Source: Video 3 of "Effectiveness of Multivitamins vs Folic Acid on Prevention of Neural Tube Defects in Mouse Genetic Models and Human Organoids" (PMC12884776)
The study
The authors grow neural tube-like organoids from human induced pluripotent stem cells in Matrigel (6-day induction) and compare folic acid alone, multivitamins/minerals and inositol for their effects on cell behaviour. They also test supplements in mouse mutants.

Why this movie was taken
It is the control (label CON: control media with 0.1% DMSO vehicle, no added nutrients) for a set of movies used to count cell divisions. The organoid comes from the WTC line with one allele of histone H2B tagged with mEGFP, so green marks chromatin and nuclei. The organoids are elliptical, with a neuroepithelial wall around a single lumen; the apical surface faces the lumen. Single panel, spinning disc confocal, imaged between induction days 5 and 6. About 5 slices, 2.5 µm apart, were taken per time point; whether frames are one slice or a projection is not stated. One frame every 3 min for 3 h; clock at top left (00:00:00 to 03:00:00, h:min:s). Scale bar 15 µm.

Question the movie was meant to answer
How many cells divide in the organoid over 3 h in control media, and when and where?

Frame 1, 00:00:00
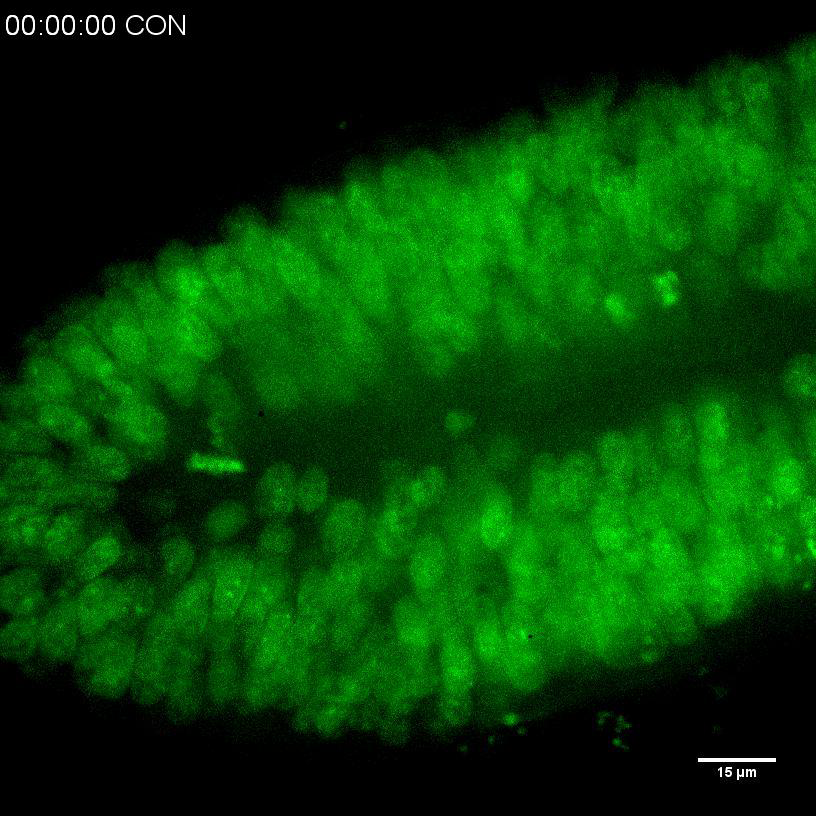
The organoid wall is a pseudostratified neuroepithelium: tightly packed human neural progenitors, with apical ends facing the single lumen and basal ends facing the surrounding Matrigel. In neuroepithelia generally, nuclei migrate with the cell cycle, lying more basally in S phase, moving apically in G2, and dividing beside the lumen before the daughter nuclei move back. H2B-mEGFP sits in nucleosomes, so it reports this cycle through chromatin shape and compaction. The control movie sets the baseline division count, without added nutrients, for judging the supplements.

At present most progenitors are in interphase, their smooth oval nuclei stacked at several depths and mostly elongated along the apical-basal axis. One cell near the rounded end of the lumen is in metaphase: its chromosomes form a compact plate about 10 µm long, seen edge-on. Faint beads of chromatin next to the plate could be unaligned chromosomes or debris from a neighbour. Farther along the opposite wall, two bright, compact bodies also lie at the apical edge. They may be sister chromatin masses from a late division, two separate mitotic cells, or dying nuclei; later frames should tell. Small bright fragments outside the basal surface are probably remnants of dead cells. With only a few optical slices sampled, divisions elsewhere in the organoid will be missed.

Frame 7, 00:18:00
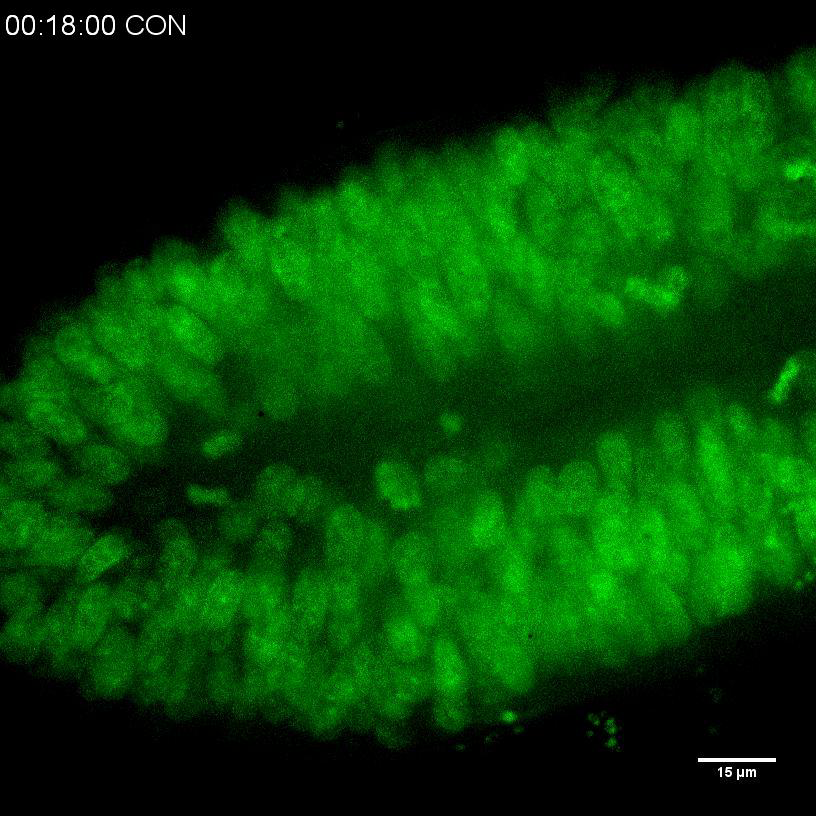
The metaphase progenitor near the rounded end of the lumen has passed the spindle checkpoint and separated its chromosomes. Its plate begins to split at 00:03, and by 00:06 the sister sets lie about 10 µm apart. They then barely move and grow dimmer and softer, as expected of telophase decondensation, although drift out of the slice could also dim them. The beads beside the plate did not prevent anaphase.

Other progenitors are in mitosis at the apical edge. In the same wall, a nucleus shifts toward the lumen as its chromatin clumps, probably reaching prometaphase. Farther along, clumped chromosomes appear beside a smooth nucleus at 00:12 and align into an edge-on plate by 00:18; the smooth nucleus stays next to them, so it is a neighbour. Close by, a short bar about 6 µm long at 00:12 broadens and softens by 00:18, probably one daughter set from a division whose sister is unseen.

The earlier pair across the lumen now looks most like sister nuclei: one softens and enlarges. Clumped chromatin from a neighbour, seen basal to the pair at 00:09, then joins the apical edge and forms a bent, plate-like bar. Condensed chromatin deeper in that wall, at the field's edge, remains unassigned.

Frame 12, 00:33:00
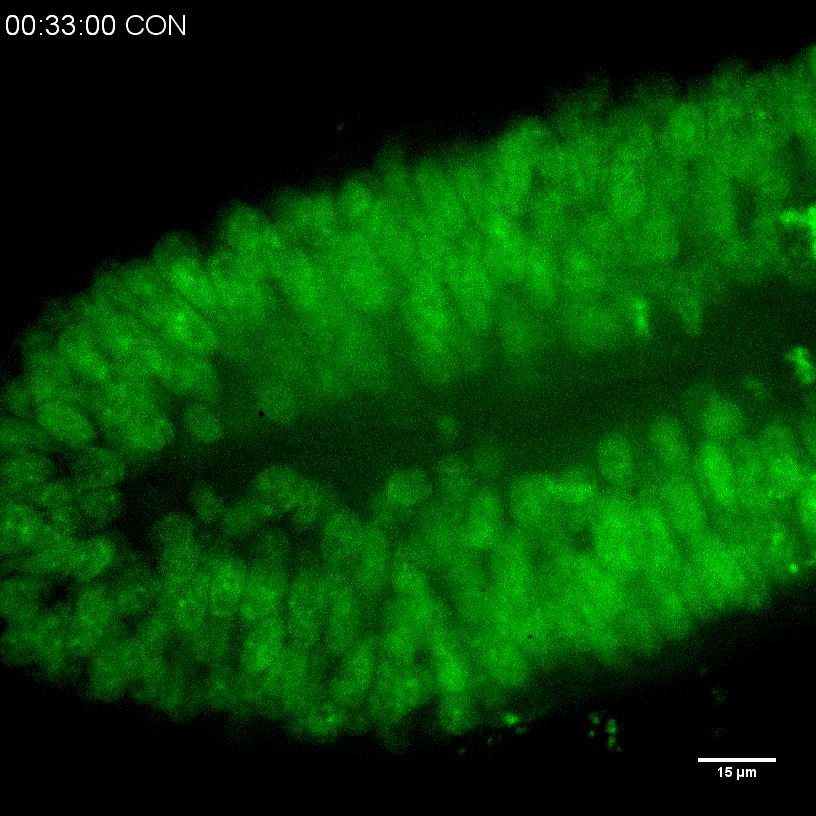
Two progenitors facing each other across the lumen enter anaphase together. In the wall opposite the first daughters, the chromosome bar lies roughly along the apical surface at 00:18, tilts, and stands nearly perpendicular to the lumen by 00:27, which fits spindle rotation; two sister sets appear at 00:30 and are about 10 µm apart at 00:33, along the apical edge. In the facing wall, the edge-on plate turns through curved profiles until 00:27, then parts into two opposed arcs at 00:30 and two masses about 10 µm apart at 00:33, one dimmer and probably tilted out of focus. Division in this plane probably leaves both daughters in the epithelium.

The prometaphase cell nearer the first daughters probably also divides. Its chromatin spreads into a disc about 9 µm wide by 00:21 and gives way at 00:24 to two smaller, touching bodies about 6 µm across, which fits segregation tilted along the viewing axis; one then rounds into a smooth nucleus.

At the field's edge, condensed chromatin shifts about 9 µm apically and tightens into a bar, probably a cell reaching metaphase. The first daughters now have smooth, rounded nuclei about 14 µm apart, so decondensation was real.

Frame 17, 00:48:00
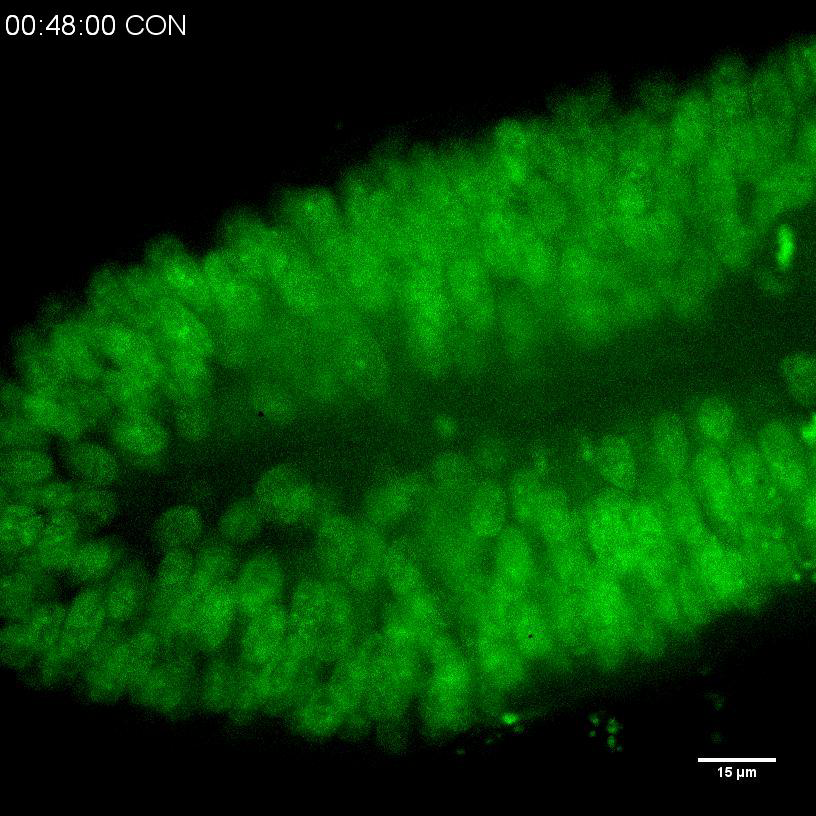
Progenitors beside the lumen move through successive stages of division. In the wall that runs on from the rounded end, a new cell reaches metaphase. Its diffuse apical chromatin sharpens into a thin edge-on plate by 00:36, and the plate turns steeper to the lumen until 00:45. By 00:48 two small, dim masses about 9 µm apart flank its former position. This is anaphase, within 3 min of the last plate view, with the sisters caught only partly in the slice and spread along the apical surface.

Both pairs that parted at 00:30 leave mitosis. Farther along this wall, the bright sister curves from 00:39 and opens into a rounded nucleus about 7 µm across by 00:48, while its dimmer partner fades. Across the lumen, the two sister sets become soft, rounded bodies by 00:42. Nuclei thus re-form within about 12–18 min of segregation.

At the field's edge across the lumen, a bar about 10 µm long hugs the edge at 00:39–00:42; at 00:45 it is about 7 µm long and lies at least 4 µm farther into view. That is the length of a daughter set, so this cell has probably just entered anaphase, with its sister beyond the field.

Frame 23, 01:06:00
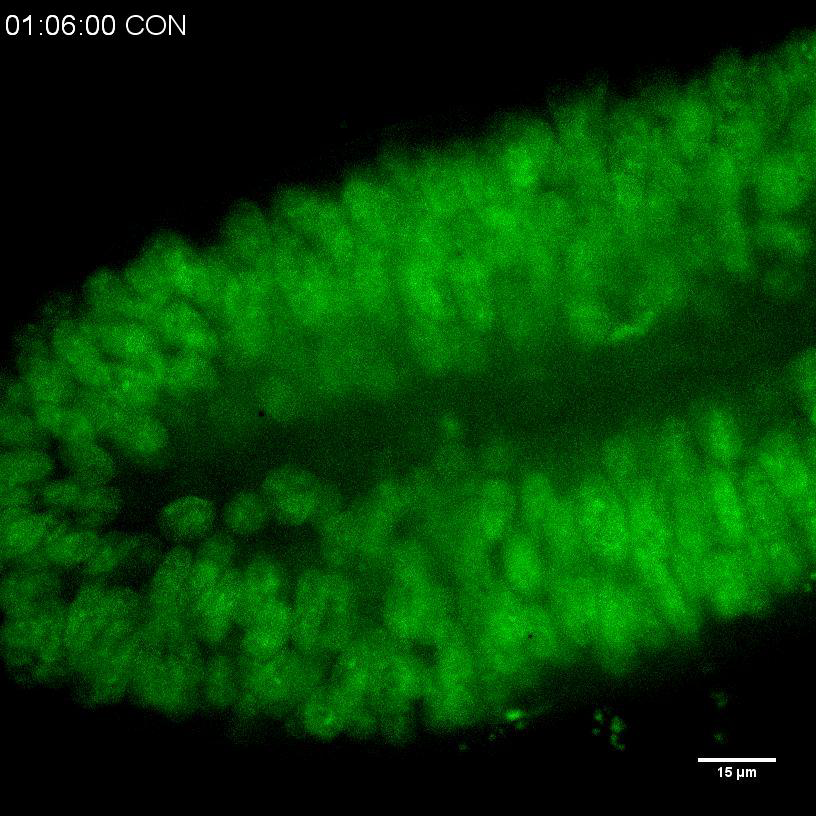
The division beside the lumen is confirmed: its two small chromatin masses are brighter at 00:51 and lie about 11 µm apart along the apical surface, then fade by 01:00. The daughters probably decondensed their chromatin in telophase, though leaving the slice would look similar. At the field's edge across the lumen, the short chromatin bar bends at 00:51, loosens into a crescent at 00:54 and becomes a soft, rounded nucleus by 00:57–01:00. This is what a daughter set does as its nuclear envelope re-forms, so a division there is probable although the sister was never in view.

In that same wall, another progenitor may be in mitosis. From 01:00 a curved chromatin band sharpens at the apical edge, next to a chromatin-poor space that could be rounded mitotic cytoplasm. The band lies almost parallel to the lumen, so it could be a plate before spindle rotation or a separated set; a nucleus squeezed by a rounded neighbour is also possible.

The first daughters fade from view by about 00:57, so their basal return cannot be followed. The rounded nuclei now apical near the lumen's end are older neighbours; one has shifted about 4 µm toward the lumen since 00:36.

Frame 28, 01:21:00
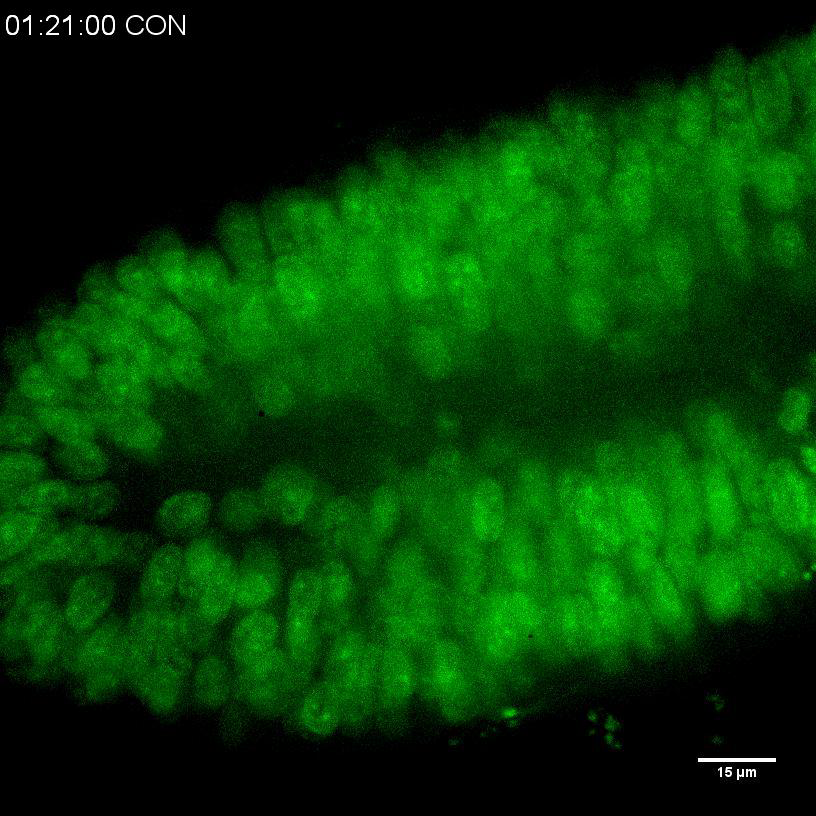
A progenitor in the same wall as the first daughters is probably completing mitosis at the field's edge. Compact chromatin appears at its apical side at 01:09 as small clumps, becomes brighter through 01:15, then takes on a smoother oval outline about 5 by 9 µm with a brighter rim by 01:18–01:21. That small size and softening fit a daughter set decondensing as its nuclear envelope re-forms. A second bright body about 10 µm away, cut by the field's edge at 01:21, could be its sister. I saw no plate or separation, so a nucleus entering the slice, or a dying one, remains possible.

Across the lumen, the curved band fades from 01:09, shows a rounded, rimmed profile at 01:15–01:18 and is nearly gone at 01:21. It never separates visibly, so my mitosis call is weaker; it may have been the rim of a compressed nucleus, though a plate turning out of focus could look similar.

The rounded nuclei near the lumen's end remain apical, smooth and in place, as expected of interphase cells.

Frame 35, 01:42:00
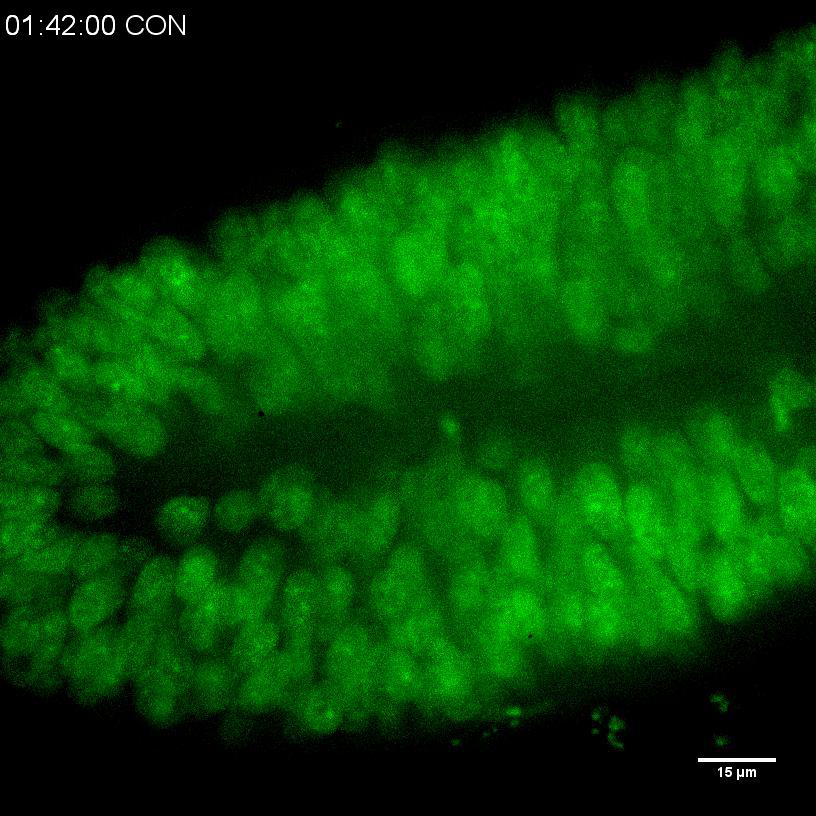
A progenitor at the field's edge, in the same wall as the first daughters, aligns its chromosomes and probably enters anaphase. Its chromatin is a dense clump beside the lumen at 01:24 and lies against the softer neighbouring body at 01:27–01:30. By 01:33–01:36 it is a thin bar about 10 µm long, as expected of an edge-on metaphase plate. The bar broadens at 01:39, and at 01:42 a dimmer, shorter bar lies about 5 µm farther into the field. That shift is about half the spacing reached by other sister sets here, so one set has probably moved toward its pole while the other lies beyond the edge. The sequence also rules against the two bodies being sisters: one stayed condensed and formed a plate while the other softened.

Across the lumen, a small apical chromatin body brightens at 01:30 and looks broader and softer by 01:36–01:42. It could be a daughter set decondensing, but I saw no plate or separation, so I would not count it.

The rounded nuclei near the lumen's end stay apical with smooth chromatin.

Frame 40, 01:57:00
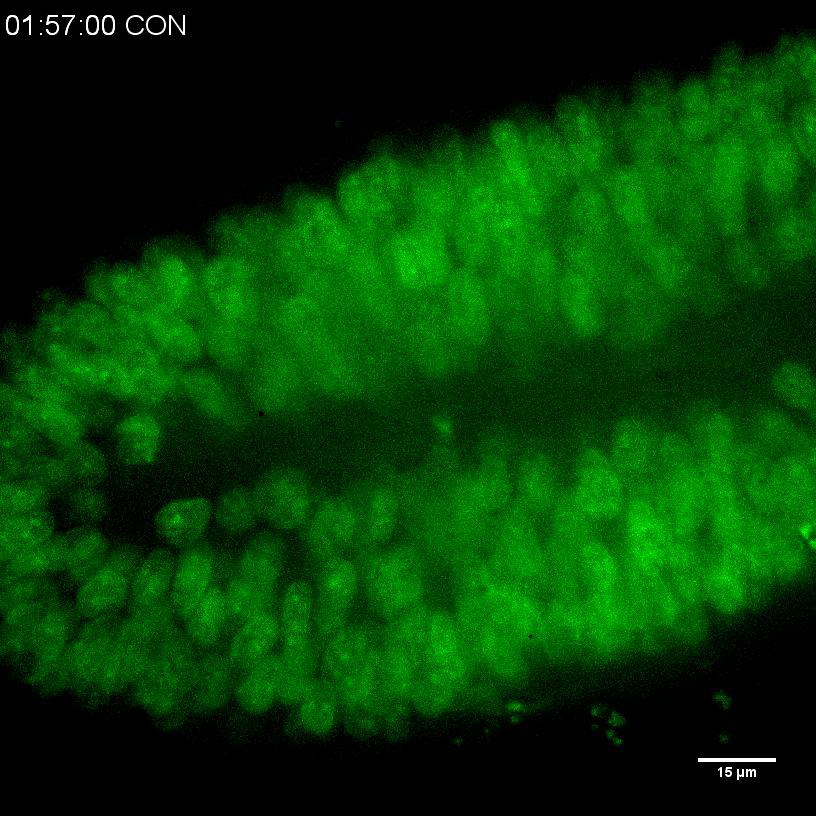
A progenitor beside the rounded end of the lumen, in the wall facing the first daughters, enters mitosis. Its nucleus is a smooth oval along the apical surface through 01:51, coarsely clumped by 01:54, and by 01:57 a compact, angular mass about 8 by 10 µm with no smooth outline. This fits late prophase passing into prometaphase: chromosomes condense, the envelope probably breaks down, and microtubules begin gathering them. No aligned plate is visible yet. Nuclear collapse in a dying cell is less likely but not excluded.

At the field's edge, the displaced chromatin set is a bright bar only about 6 µm long at 01:45–01:48, with about 60% of the plate's signal. It loosens at 01:51 and rounds into a smooth nucleus by 01:54, lying beside the older soft neighbour. A daughter nucleus re-forming explains this best, so I count a probable division here; its sister was never clearly in view. Bright chromatin basally at that edge is unassigned and could be a dying nucleus.

The rounded nuclei remain apical and in interphase.

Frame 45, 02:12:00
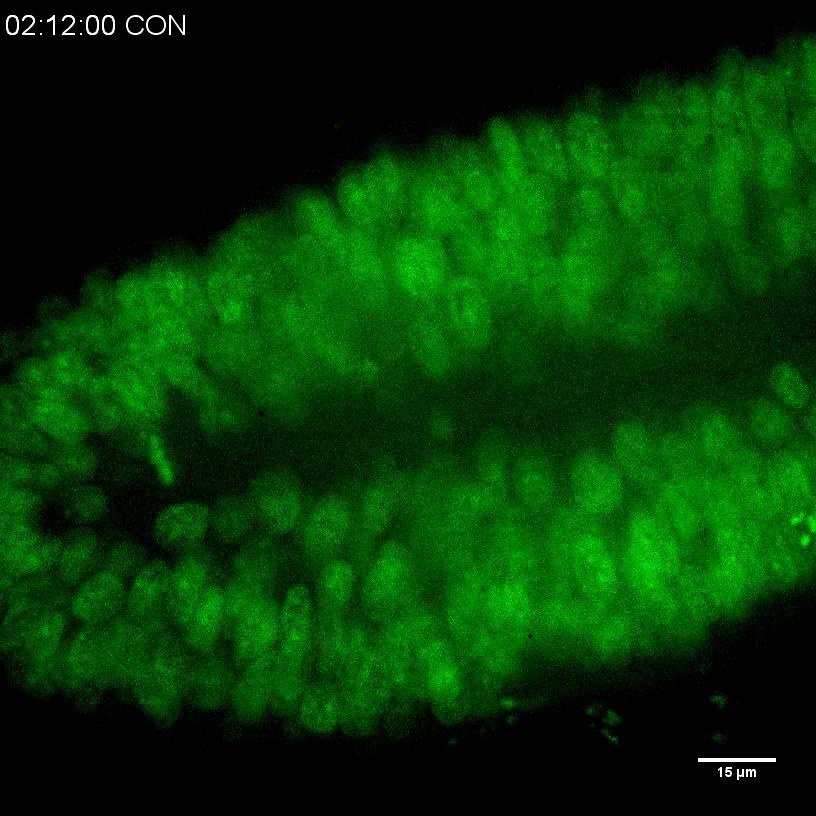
The progenitor beside the rounded end of the lumen completes chromosome congression and reaches metaphase, which makes nuclear collapse in a dying cell very unlikely. In this kind of mitosis, spindle microtubules attach to kinetochores and move chromosomes to the equator. Here the angular chromatin mass becomes an irregular band by 02:00 and narrows by 02:03. At 02:06 it looks broader and open, probably because the forming plate is tilted or turning, and by 02:09–02:12 it is a thin, edge-on plate about 10 µm long. Alignment thus takes roughly 12 min from the first prometaphase view. The plate stands steeply to its wall's apical surface, so the spindle probably lies along the lumen. No sister sets have separated, so the checkpoint may still be active.

At the basal field edge, the unassigned chromatin now appears as several small, bright pieces, which supports apoptotic fragmentation rather than division. The rounded nuclei near the lumen's end keep their apical place.

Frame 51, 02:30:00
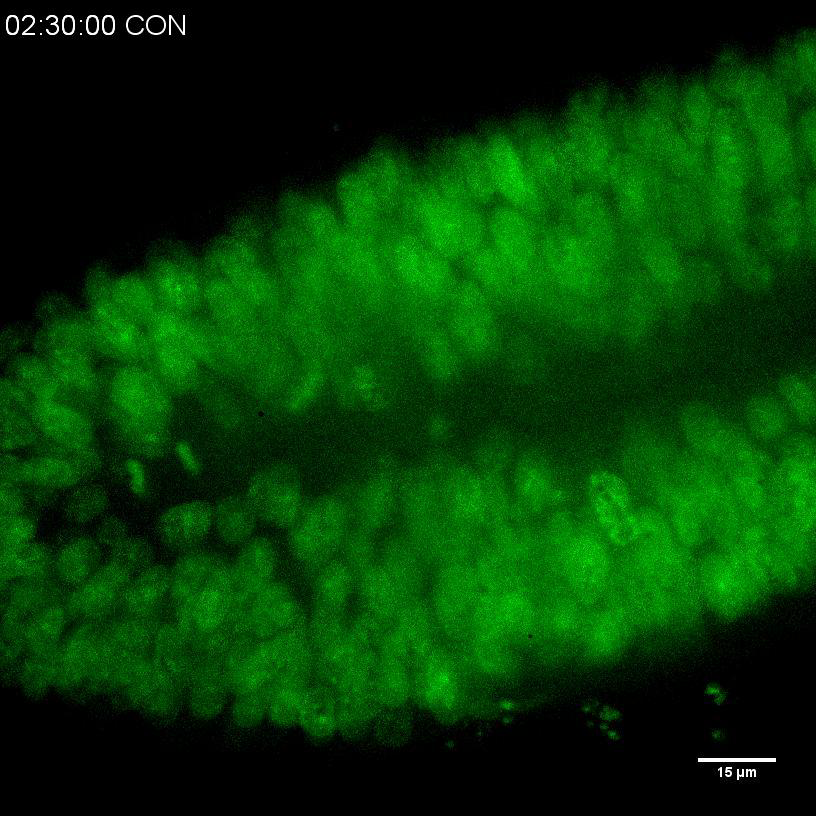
The progenitor beside the rounded end of the lumen passes the spindle checkpoint. Its plate holds until 02:18, begins to part at 02:21, and by 02:24 its sister sets lie about 11 µm apart on either side of the old equator, along the lumen as the plate's angle predicted. They then hold that spacing and their length of 6–7 µm, so chromosome movement is finished within about 3 min. First prometaphase view to anaphase takes about 24 min. This is a clear count; cytokinesis itself is unlabelled.

Farther along the same wall, two more progenitors are in metaphase side by side. In one, an apical chromatin bar turns from nearly parallel to the lumen at 02:15 to a steep plate by 02:21–02:24, suggesting spindle rotation; it then dims and becomes clumpy by 02:30. The second bar, 11–14 µm away from 02:24, is 9–10 µm long. That is the length of a full plate rather than a sister set, so it is probably a neighbour's.

Across the lumen, a large, smooth subapical nucleus resolves into coarse chromatin threads by 02:30, probably prophase, while shifting about 4 µm basally. The rounded nuclei stay apical.

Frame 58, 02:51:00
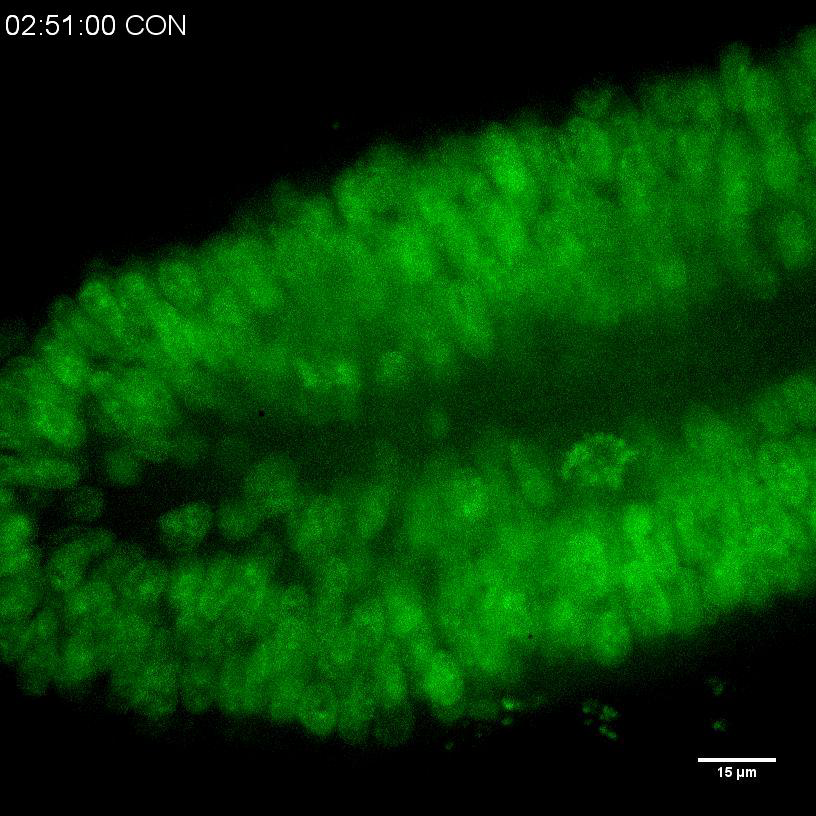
One of the two neighbouring metaphase progenitors enters anaphase. Its steep plate at 02:33 opens into two arcs at 02:36, and by 02:39 the sister sets lie about 10 µm apart along the apical surface; the farther set rounds and softens by 02:51, a daughter nucleus re-forming. The other plate, still about 10 µm long at 02:33, broadens at 02:36 and gives two short, parallel bars about 7 µm apart at 02:39, probably its own, more oblique anaphase. Just basal to them, loose chromatin clumps and a hollow ring appear by 02:45 and move toward the lumen, perhaps another cell entering mitosis.

Across the lumen, the prophase cell enters prometaphase. Its threads become bright clumps by 02:33 and an irregular bar at 02:36–02:39, then a ring of chromosome arms at 02:42, about 10 by 14 µm at 02:51. The bar may be the same ring seen edge-on. In human cultured cells, such rosettes form as dynein carries chromosomes poleward on laterally attached microtubules (PMC5832872). The chromatin also moves about 11 µm toward the lumen after 02:33. A thin bar beside it loosens by 02:45 and is unassigned.

Beside the rounded end, the separated sisters soften after 02:33, as in telophase.

